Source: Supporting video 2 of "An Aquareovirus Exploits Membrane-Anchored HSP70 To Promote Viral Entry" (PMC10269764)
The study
The authors work on grass carp reovirus (GCRV), a double-stranded RNA virus of fish whose disease depends on water temperature. They study the host heat shock protein HSP70 and the viral outer capsid protein VP7 in cultured grass carp cells.

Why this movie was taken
It is one of two live recordings of cells co-transfected with plasmids for VP7 fused to DsRed (red) and HSP70 fused to EGFP (green). This one shows the green channel, reporting HSP70, over a transmitted-light view of the cells; video 1 is for VP7. Cells without green have no detectable HSP70-EGFP. The main text says the cells are GCO (grass carp ovary); the supplement says CIK (grass carp kidney). No virus infection is mentioned for the recording. Nikon confocal laser microscope, one picture every 15 min; total time not stated and no clock shown. Single panel; scale bar at bottom right, 20 µm.

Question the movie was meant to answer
Where is HSP70-EGFP in living cells that were also given VP7, and does its distribution change over time?

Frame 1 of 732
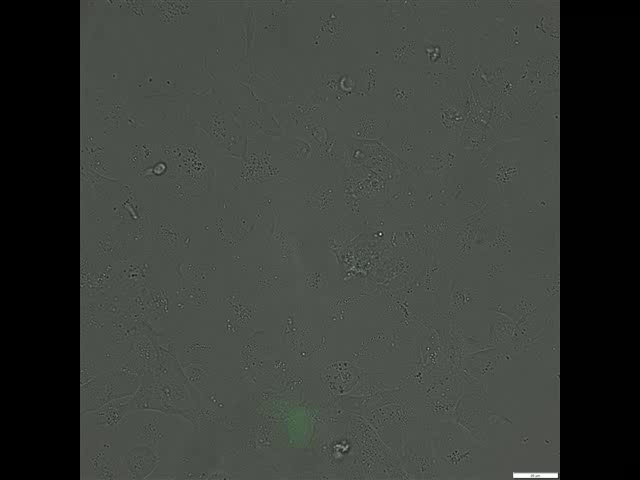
The cells form a flat, adherent grass carp monolayer, thin enough that in transmitted light little stands out except some edges and the clusters of refractile granules, probably lipid droplets and lysosomes, that crowd around many cell centres. Every cell should carry its own HSP70, a chaperone that uses ATP to bind and release exposed hydrophobic stretches of unfolded proteins. In other vertebrate cells it is mostly cytosolic, with some in the nucleus, and stress can move more of it there. Only plasmid-made HSP70-EGFP is visible here. The experiment asks where this chaperone sits, and whether it relocates, in cells also given VP7, a capsid protein that might be its client or partner. VP7-DsRed is not displayed here, but video 1 shows it in this same field and can be laid against this one. No infection is described.

At the start, one patch has detectable HSP70-EGFP and its neighbours have none, as expected if few cells took up or yet express the plasmid. The signal is weak and diffuse, without puncta. It is strongest in an oval about 11 by 17 µm, with a fainter veil to one side. VP7 is the other way round, stronger in the veil than in the oval, so these are probably two touching cells with different plasmid doses. The oval is nucleus-sized, but thicker cytoplasm around a nucleus could look the same without a nuclear marker.

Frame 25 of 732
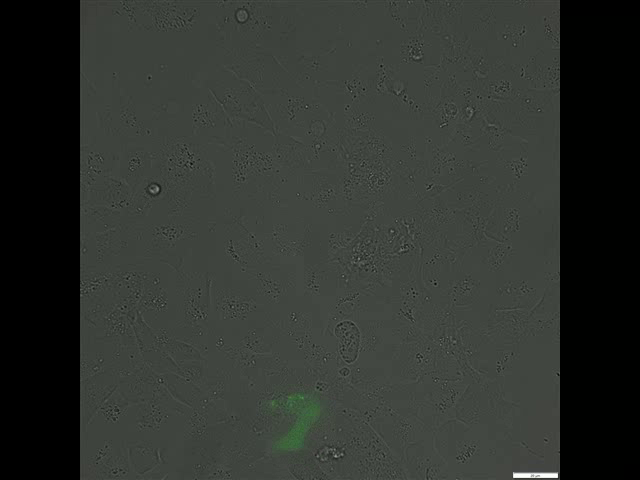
Two touching transfected cells are accumulating HSP70-EGFP, most likely because translation from the plasmid outpaces turnover. Their signal rises gradually over about 1.25 h while every neighbour stays negative, though the transmitted-light background also dims, so a display change may exaggerate the gain.

The two cells distribute it differently. In one, the compact oval lengthens into a slanting band about 27 µm long that stays smooth. This outline weakens my suggestion of nuclear enrichment: much of the band is probably thick cytoplasm, although a nucleus could lie within it. The cell is probably changing shape and carrying freely diffusing chaperone with it.

The other, which was only a faint veil, shows its own outline early, and late in the interval it gains bright puncta and small dark gaps. The gaps are probably vesicles or lipid droplets that exclude HSP70. In the VP7 recording of this field, VP7 is already clustered at these sites, so the puncta are probably chaperone gathered on VP7-containing clusters. Whether those are aggregates or membrane-bound bodies is not shown, and the DsRed tag can itself aggregate [PMC5342341].

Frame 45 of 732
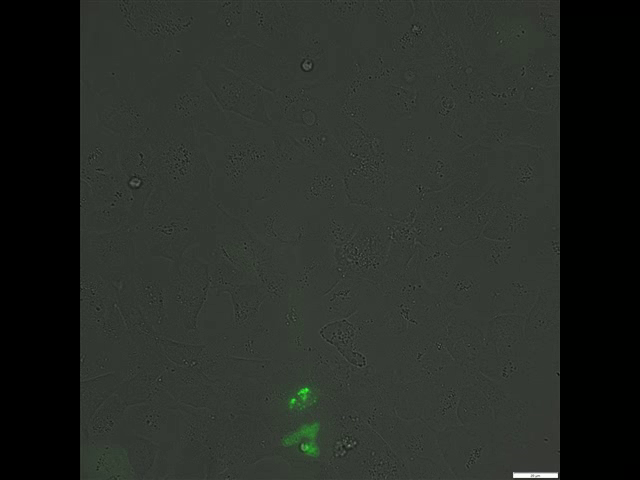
HSP70-EGFP sits in two populations in two neighbouring cells: a punctate cluster, and a compact body with diffuse signal. Early in the interval the smooth band abruptly becomes a smaller, sharp-edged body, and a gap opens between it and the punctate cell. Small rounded bodies appear at the compact cell's ends, possibly blebs or debris, and it then rounds up and spreads into a triangle. Such reshaping suggests contraction and motility rather than simple collapse, but stress remains possible.

In the other cell, the puncta persist, brighten and gather into larger clumps while the diffuse signal around them stays low. In the VP7 recording of this field VP7 fills the same clumps, so HSP70-EGFP is probably accumulating on VP7-containing aggregates or bodies.

Faint signal also emerges in a few distant cells, diffuse in one and granular in others. This suggests late-starting expression, though granule autofluorescence could explain the specks.

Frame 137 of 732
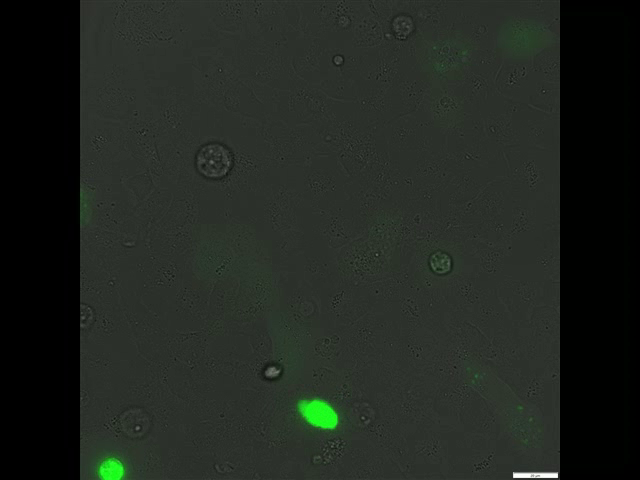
Several cells in the monolayer are contracting and rounding up, and this concentrates the HSP70-EGFP they already hold. Beside the lower border, a flat cell fills gradually with diffuse signal, then shrinks abruptly into a small, bright sphere. A faint, flat cell farther up rounds in the same way. Rapid brightening here therefore probably reflects compaction more than new synthesis. A cell with neither HSP70-EGFP nor VP7-DsRed detectable also rounds early and stays round with no visible daughters, so stress or detachment is likelier than mitosis, and neither reporter is required.

In the punctate cell, clumps slowly merge into an elongated mass with satellite puncta. Late in the interval the whole cell becomes a solid, bright spindle, saturated enough to hide any puncta. VP7 stays in a smaller mass at one side of it, so HSP70-EGFP has probably spread beyond the VP7 cluster.

The triangular cell breaks into fragments and loses nearly all its signal early, leaving small remnants, so I now favour its death over the motility I suggested.

More cells show late, weak expression, some diffuse and others punctate. In the VP7 recording of this field VP7 is already clustered in the punctate ones and still diffuse in the diffuse upper-right cell, so HSP70-EGFP probably clusters where VP7 has clustered.

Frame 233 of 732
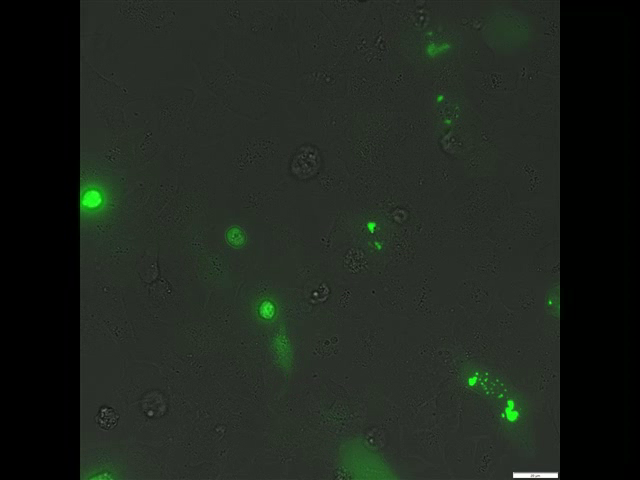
HSP70-EGFP puncta can give way to diffuse signal across a whole cell. In the cell at the left edge, puncta multiply and brighten, then a solid glow replaces them as it contracts into a sphere. In a central cell, a row of puncta brightens, then disappears between two views, leaving an unsaturated, diffuse spindle. Saturation alone therefore does not account for the loss of puncta. In both cells the VP7 recording of this field shows VP7 still clumped after HSP70-EGFP has turned diffuse. The VP7 clusters do not dissolve, so chaperone is probably leaving them. Rupture of a surrounding membrane, which would free EGFP while aggregated DsRed stayed put, is still possible.

The first spindle, now with small dark vacuole-like holes, spreads again, then dims sharply beside rounded blebs and vanishes, consistent with membrane rupture and leakage at death. Puncta are not required for rounding: two diffuse cells also shrink into small spheres.

Elsewhere puncta persist and grow: the lower-right cell builds large clumps at both ends with small puncta between, suggesting coalescence. One upper-right cell stays flat and diffuse for HSP70-EGFP and for VP7 alike, so expression alone does not force clustering.

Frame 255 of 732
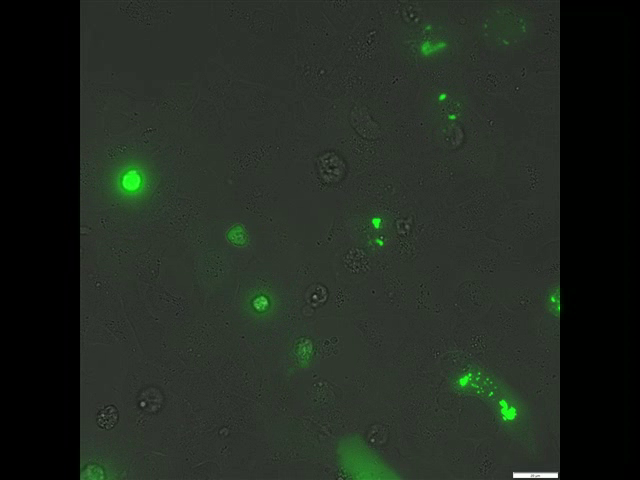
HSP70-EGFP clusters form even in a cell that was diffuse until now. The upper-right cell holds even signal for most of the interval, then puncta appear around the edge of its hazy region as the glow between them fades. VP7 in the same cell, diffuse until now, condenses into a ring of bright puncta one or two views earlier, and the first HSP70-EGFP puncta lie on them. Chaperone is therefore probably following VP7 into new clusters, although VP7 is the brighter signal and its puncta would be seen first. The flat cell at the lower border stays brighter yet diffuse, and its VP7 is diffuse too, so expression level alone does not set clustering. The right-edge cell goes from one obvious punctum to several, while the lower-right cell keeps its clumps and puncta as diffuse signal spreads around them.

The central spindle contracts steadily to a small, granular oval without brightening much. Unlike earlier compacting cells, it has therefore probably lost HSP70-EGFP, perhaps by leakage. The bright left sphere moves about 17 µm inward, briefly with a pointed projection, so it is weakly attached or still motile.

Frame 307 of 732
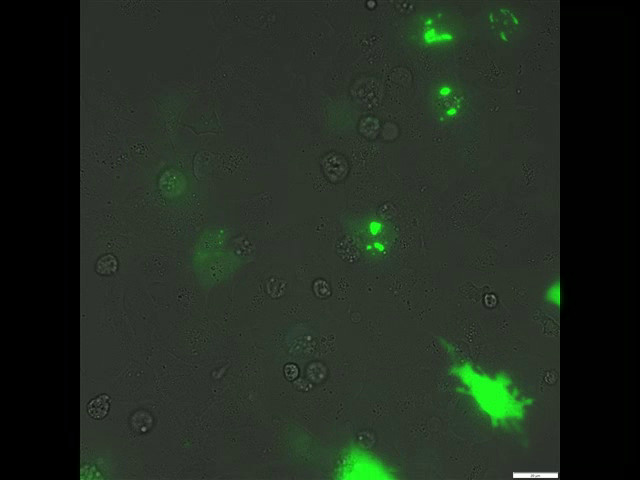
HSP70-EGFP again leaves clusters and floods whole cells, now in two cells. In the lower-right cell, clumps and puncta grow and crowd together while diffuse signal rises slowly and the cell shortens. Late in the interval its puncta abruptly give way to a solid, saturated glow, and spiky projections, probably retraction fibres, mark its contraction. The right-edge cell also turns solid in that late step. In the lower-right cell VP7 remains one compact mass and does not enter the spikes that HSP70-EGFP fills, so the chaperone pool has been freed while the VP7 clusters stay. Saturation could still hide chaperone left on them.

Rounded cells are losing their chaperone. The left sphere widens from about 8 to 12 µm as it dims, consistent with swelling and leakage. Two smaller spheres lose their signal suddenly and apparently leave granular remnants, suggesting membrane rupture. The left sphere stays bright for VP7, so what leaks is soluble HSP70-EGFP, while VP7 is held as aggregate. More unlabelled cells also round, some with no detectable VP7 either, so stress reaches beyond visible expressers.

Clustering continues elsewhere: the upper-right cell's puncta become curved bars around its margin, probably by growth or fusion, supporting real clustering over a focus shift. A faint flat cell left of centre brightens, mostly diffusely.

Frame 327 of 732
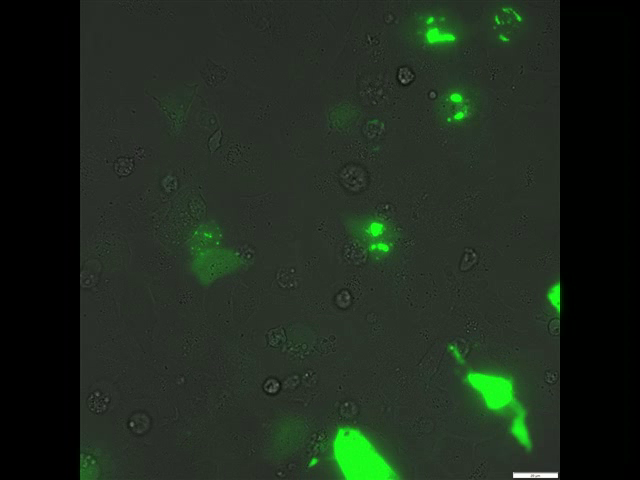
Two strongly expressing cells contract yet keep their HSP70-EGFP, so flooding with diffuse signal is not immediately followed by lysis. The lower-right cell loses its many spikes early and consolidates into a smooth body with two opposite tails, probably its last adhesions. The lower-border cell pulls into a sharp-edged body, leaving a bright fragment behind, probably a torn retraction fibre. Both stay saturated, which could hide clusters; VP7 in the lower-border cell has in fact turned punctate.

The left sphere loses nearly all its chaperone early and shrinks from about 12 to 7 µm, leaving a granular body that still holds bright VP7. This supports swelling, then membrane rupture and leakage of the soluble pool alone.

The faint cell I described left of centre now looks like two touching cells: one gains puncta, while its angular neighbour brightens diffusely. VP7 is punctate in the first and diffuse in the second, so here too HSP70-EGFP takes the pattern VP7 already has.

Large clumps in the central and upper-right cells persist. In one, small puncta between two clumps become fewer, perhaps through merging or dissolution, so established clusters can be long-lived.

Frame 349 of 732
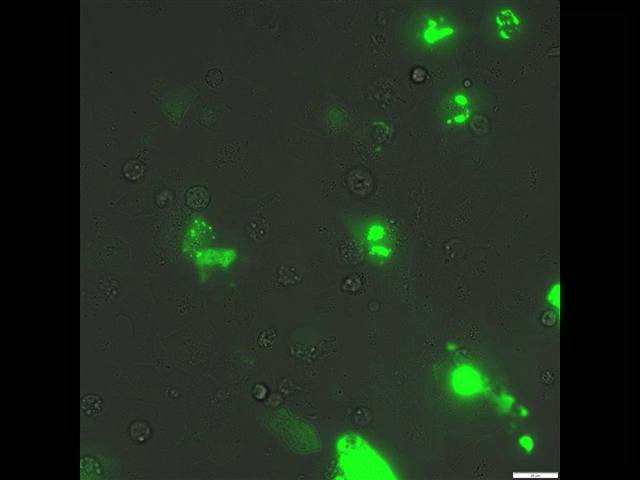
The lower-right cell completes its collapse into a sphere without losing its HSP70-EGFP. Its body rounds to about 13 µm while the upper tail breaks into beads and the lower tail narrows and fragments, leaving a bright piece behind. This supports the idea that the tails were its last attachments. The fragments keep their chaperone, so they have probably resealed, and the sphere's persistent brightness suggests its membrane is still intact. Nearby, the lower-border cell gains small dark holes near its tip, probably vacuoles that exclude HSP70.

Clusters continue to coalesce in the central cell, where the lower pair becomes one crescent early on. The upper-right cell's curved bars draw closer together as that cell seems to contract.

Left of centre, the punctate cell gains brighter puncta. Its angular neighbour repeatedly reshapes, then shortens, brightens and turns patchy. VP7 in that neighbour breaks from smooth to many puncta midway, before HSP70-EGFP shows more than patches, so chaperone again seems to lag behind VP7; compaction may explain the rest of the brightening. Two cells with little or no HSP70-EGFP above them also round, again pointing to stress beyond strong expressers.

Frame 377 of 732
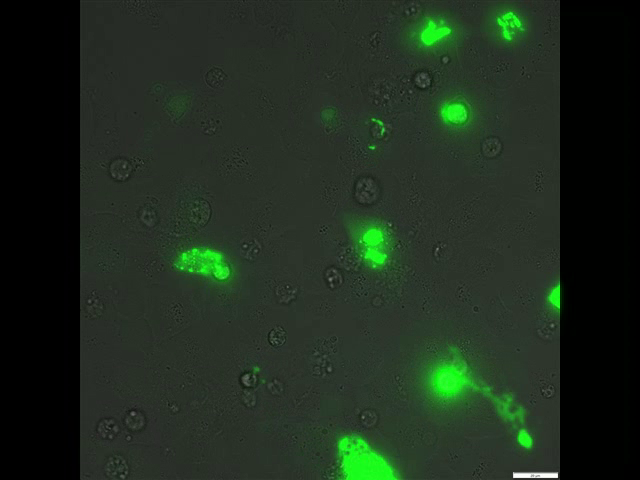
HSP70-EGFP floods another clustered cell, this time before the cell contracts. In the upper-right cell with two large clumps, diffuse signal first fills a flat outline about 20 µm wide while both clumps remain. The clumps then vanish, and the cell shrinks to a sphere about 12 µm across. Compaction therefore does not cause the flooding, and the modest brightness argues against clumps hidden by saturation. Chaperone release and lysosomal rupture both still fit. Long-lived clusters can thus end abruptly, although those in the central cell keep enlarging.

Left of centre, the angular cell rounds against its punctate neighbour, whose puncta brighten as diffuse signal rises between them.

Two weak expressers near the lower border lose most of their signal: one flat cell fades gradually, perhaps by thinning or leakage, while the corner cell becomes a granular sphere.

The lower-right sphere stays bright, but its lower tail now looks like a continuous, frayed strand, so I was premature in calling its pieces separate, resealed fragments.

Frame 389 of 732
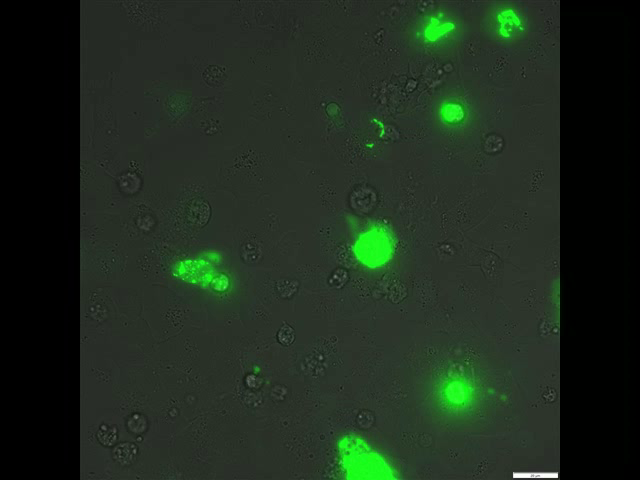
The central cell's long-lived HSP70-EGFP clusters end in another abrupt flood. Diffuse signal first rises around both large clumps, then a saturated sphere about 18 µm across replaces them between two views. Rising diffuse signal again precedes the switch, which suggests that a slow release of chaperone leads to sudden collapse, although saturation could hide surviving clumps and lysosomal rupture still fits.

The lower-right cell's tail and bright end piece lose nearly all their chaperone early, leaving two faint beads and a dim remnant. The sphere stays bright, so its membrane is probably intact and was sealed off from the leaking tail. The end piece may therefore have been separate after all, even if its links looked continuous.

The right-edge cell dims sharply to a broad veil late on. VP7, which ruptured cells here keep, fades from the same place, so the cell has probably slipped out of view. Left of centre, the punctate cell extends a lobe in which HSP70-EGFP is diffuse. VP7 forms a few large clusters in that lobe, so it is cytoplasm or a cell fragment carrying VP7 aggregates with little chaperone on them, rather than a simple bleb. The two uppermost clustered cells keep their clumps.

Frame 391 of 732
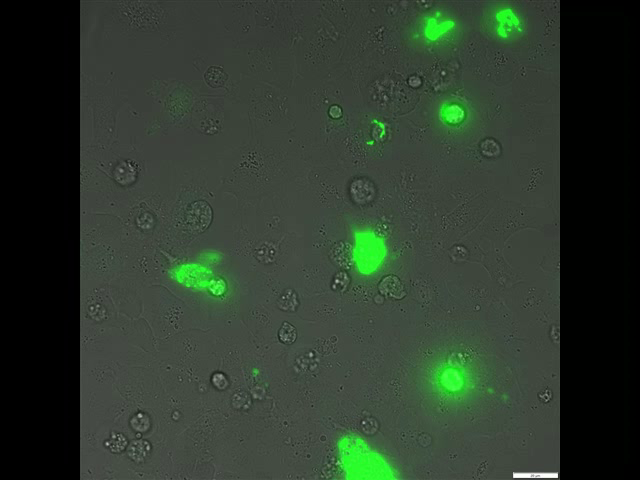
The central cell is still reshaping after its clusters flooded, so the switch to diffuse HSP70-EGFP was not immediately lethal. Its sphere becomes an angular body about 15 by 20 µm, probably by pulling on remaining adhesions, and it stays saturated, which suggests an intact membrane but could hide clumps.

Left of centre, the punctate cell may be next: diffuse HSP70-EGFP fills it and its puncta become indistinct, as in earlier floods, while its VP7 remains in sharp clusters. Its diffuse lobe is unchanged, though only one 15-min step has passed. The lower-border cell's vacuole-like holes also become harder to see. The transmitted-light view sharpens at the same moment, however, so a refocus may contribute to both changes in HSP70-EGFP.

The right-edge cell's faint veil disappears together with its VP7, so it has probably left the view. The lower-right sphere and the two uppermost clustered cells keep their chaperone, so flooding remains a cell-by-cell event.

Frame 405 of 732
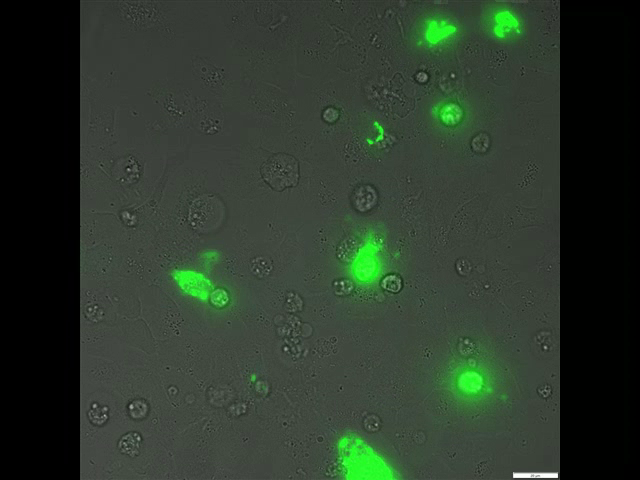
The flooded central cell is now rounding up, but it keeps most of its HSP70-EGFP. Its angular body draws steadily into a sphere about 12 µm wide with a tapering neck, probably as adhesions release one end at a time. The lower-right sphere also stays bright and moves about 8 µm toward its stationary tail beads; a thin remaining tether could pull it, though drift is possible.

Left of centre, the spindle stays mottled, so the flood I anticipated has not completed. Its rounded neighbour dims while its side lobe stays faintly diffuse, and the VP7 clusters in the lobe remain bright, so the lobe's VP7 aggregates carry little chaperone. The upper sphere that flooded earlier also dims and turns granular, suggesting slow leakage.

Above the central cell, a curved chain of clusters persists while a rounded, unlabelled body moves out from beside it. With little diffuse signal around it, the chain is probably insoluble or enclosed HSP70-EGFP.

A weak upper-left expresser loses its signal early. Nearby, a cell without detectable HSP70-EGFP grows a clear, bubble-like margin, suggesting membrane blistering, so injury is not confined to visible expressers.

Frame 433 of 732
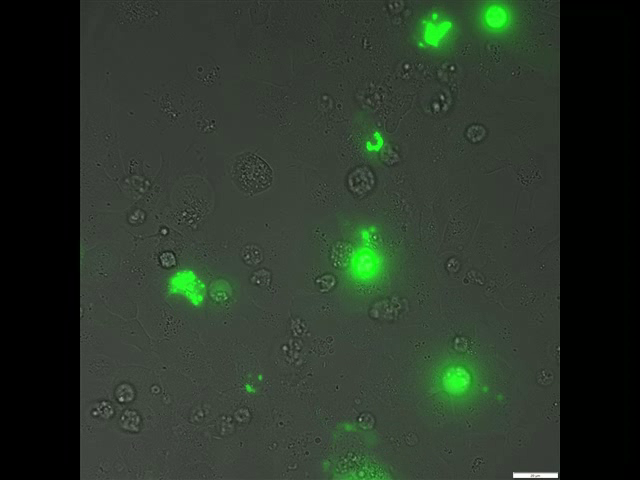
HSP70-EGFP floods one more clustered cell, the uppermost right one, and again the flood precedes contraction. Its clumps give way early to a solid, saturated glow across about 20 µm, then it draws through a polygonal outline into a sphere about 10 µm wide. Adhesions probably let go after the chaperone redistributes, though saturation could hide clumps.

The lower-border cell instead reaches probable lysis without a visible cluster-to-flood switch. Its holes enlarge through most of the interval, leaving bright pockets between them, then nearly all its HSP70-EGFP drops abruptly, exposing granular contents and rounded blebs. Its many VP7 puncta stay in place through that drop. Vacuolation followed by membrane rupture fits best: soluble chaperone escapes and VP7 aggregates stay behind.

Leakage seems slower elsewhere: the upper flooded sphere fades over several views and grows a pale bulge before losing detectable signal. Left of centre, the side lobe loses its HSP70-EGFP but keeps its VP7 clusters, and the rounded neighbour swells as it dims, while the punctate cell stays lumpy.

The curved chain closes toward a horseshoe as faint diffuse signal appears beside it, possibly early release. The central sphere stays bright as its neck beads.

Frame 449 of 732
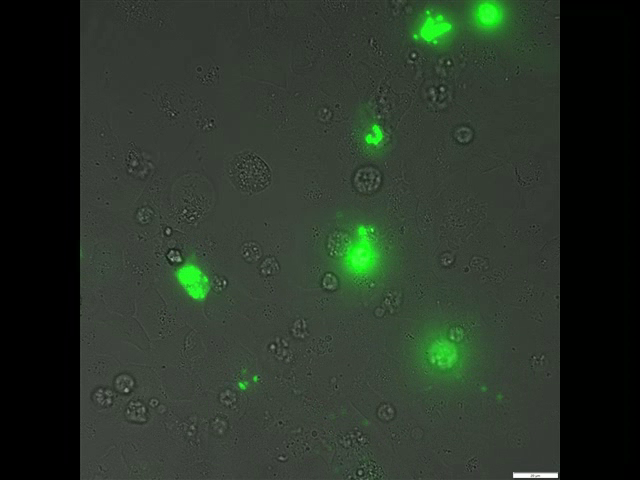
HSP70-EGFP is draining from cells at different rates, probably reflecting how each membrane fails. Left of centre, the swollen, rounded neighbour loses its remaining chaperone early and shrinks from about 11 to 8 µm, leaving a granular body; swelling, then rupture, fits. The lower-border cell also drops to faint traces, completing its probable lysis. The lower-right sphere instead dims gradually at about 12 µm across, its granular texture no longer hidden by saturation. That suggests slow leakage, though floating out of focus could contribute. It moves briefly toward its tail beads, then well away while they stay put, so the tether I proposed has either broken or was never pulling it; drift now fits better.

The punctate cell compacts into a smoother oval, with diffuse signal masking most puncta, but lumps and small holes remain, so its flood is incomplete. The horseshoe thickens and tightens as diffuse signal spreads around it, strengthening the case for early release. The central sphere and two uppermost cells remain bright, the left one of that pair still clustered.

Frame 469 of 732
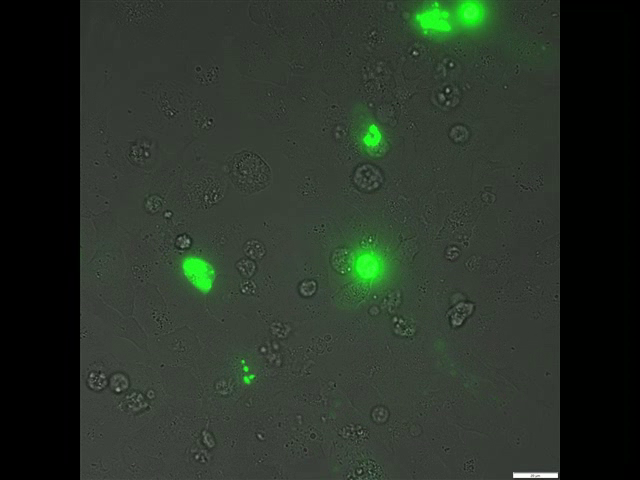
The lower-right cell's slow leak ends in probable membrane rupture. Its sphere holds dim HSP70-EGFP for several views, then loses nearly all of it between two views, leaving a granular body, in focus, that shrinks to about 9 µm and drifts off. Focus therefore does not explain this loss. A faint trail stays on the substrate toward the tail beads, probably adherent membrane left behind, then fades.

The central cell's beaded neck also loses its chaperone abruptly while the sphere stays saturated. As in the lower-right cell earlier, this suggests the body had sealed off from a failing neck.

Left of centre, the punctate cell briefly extends a point, then smooths into an almost solid oval with few holes, so its flood is nearly complete, though saturation could hide puncta. The horseshoe closes toward a ring as diffuse signal outlines its cell more clearly. Below the punctate cell, a few faint specks become a row of bright puncta with little diffuse signal, so clustering is still starting or strengthening in other cells.

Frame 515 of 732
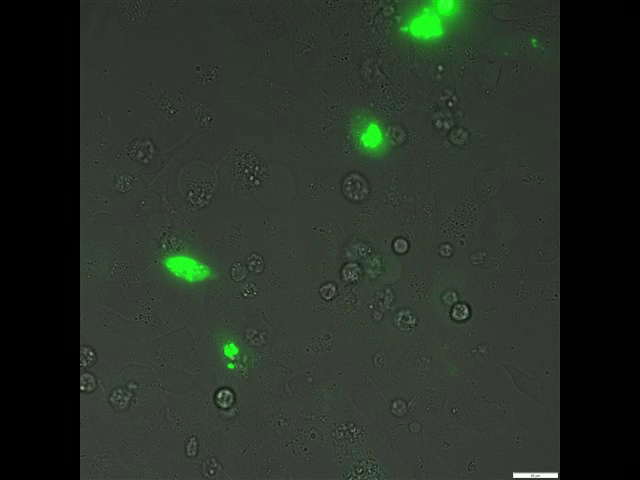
The flooded central cell finally loses its HSP70-EGFP. Its sphere stays bright through most of the interval, then breaks into a smaller, lobed, unsaturated remnant, and one view later nearly all signal is gone, leaving a pale, faintly labelled body in place. VP7 there stays at full brightness. Membrane failure over 15-30 min fits best, with soluble chaperone escaping and VP7 aggregate staying. It comes about 6 h after the clusters dispersed and well after the neck failed, so flooding may precede death without directly triggering it.

Clusters are still coalescing elsewhere. Below the left-of-centre cell, separate puncta merge stepwise into a lobed clump with one satellite as a weak diffuse haze appears. The ring fills early into a compact mass surrounded by stronger diffuse signal, and puncta emerge in a faint cell at the far upper right.

The left-of-centre cell extends a point, then elongates into a spindle about 21 µm long, so it remains contractile and attached. Bright spots persist at its edge; I overstated how complete its flood was.

Unlabelled cells also round, some without detectable VP7, and one grows a clear blister, so injury still extends beyond visible expressers.

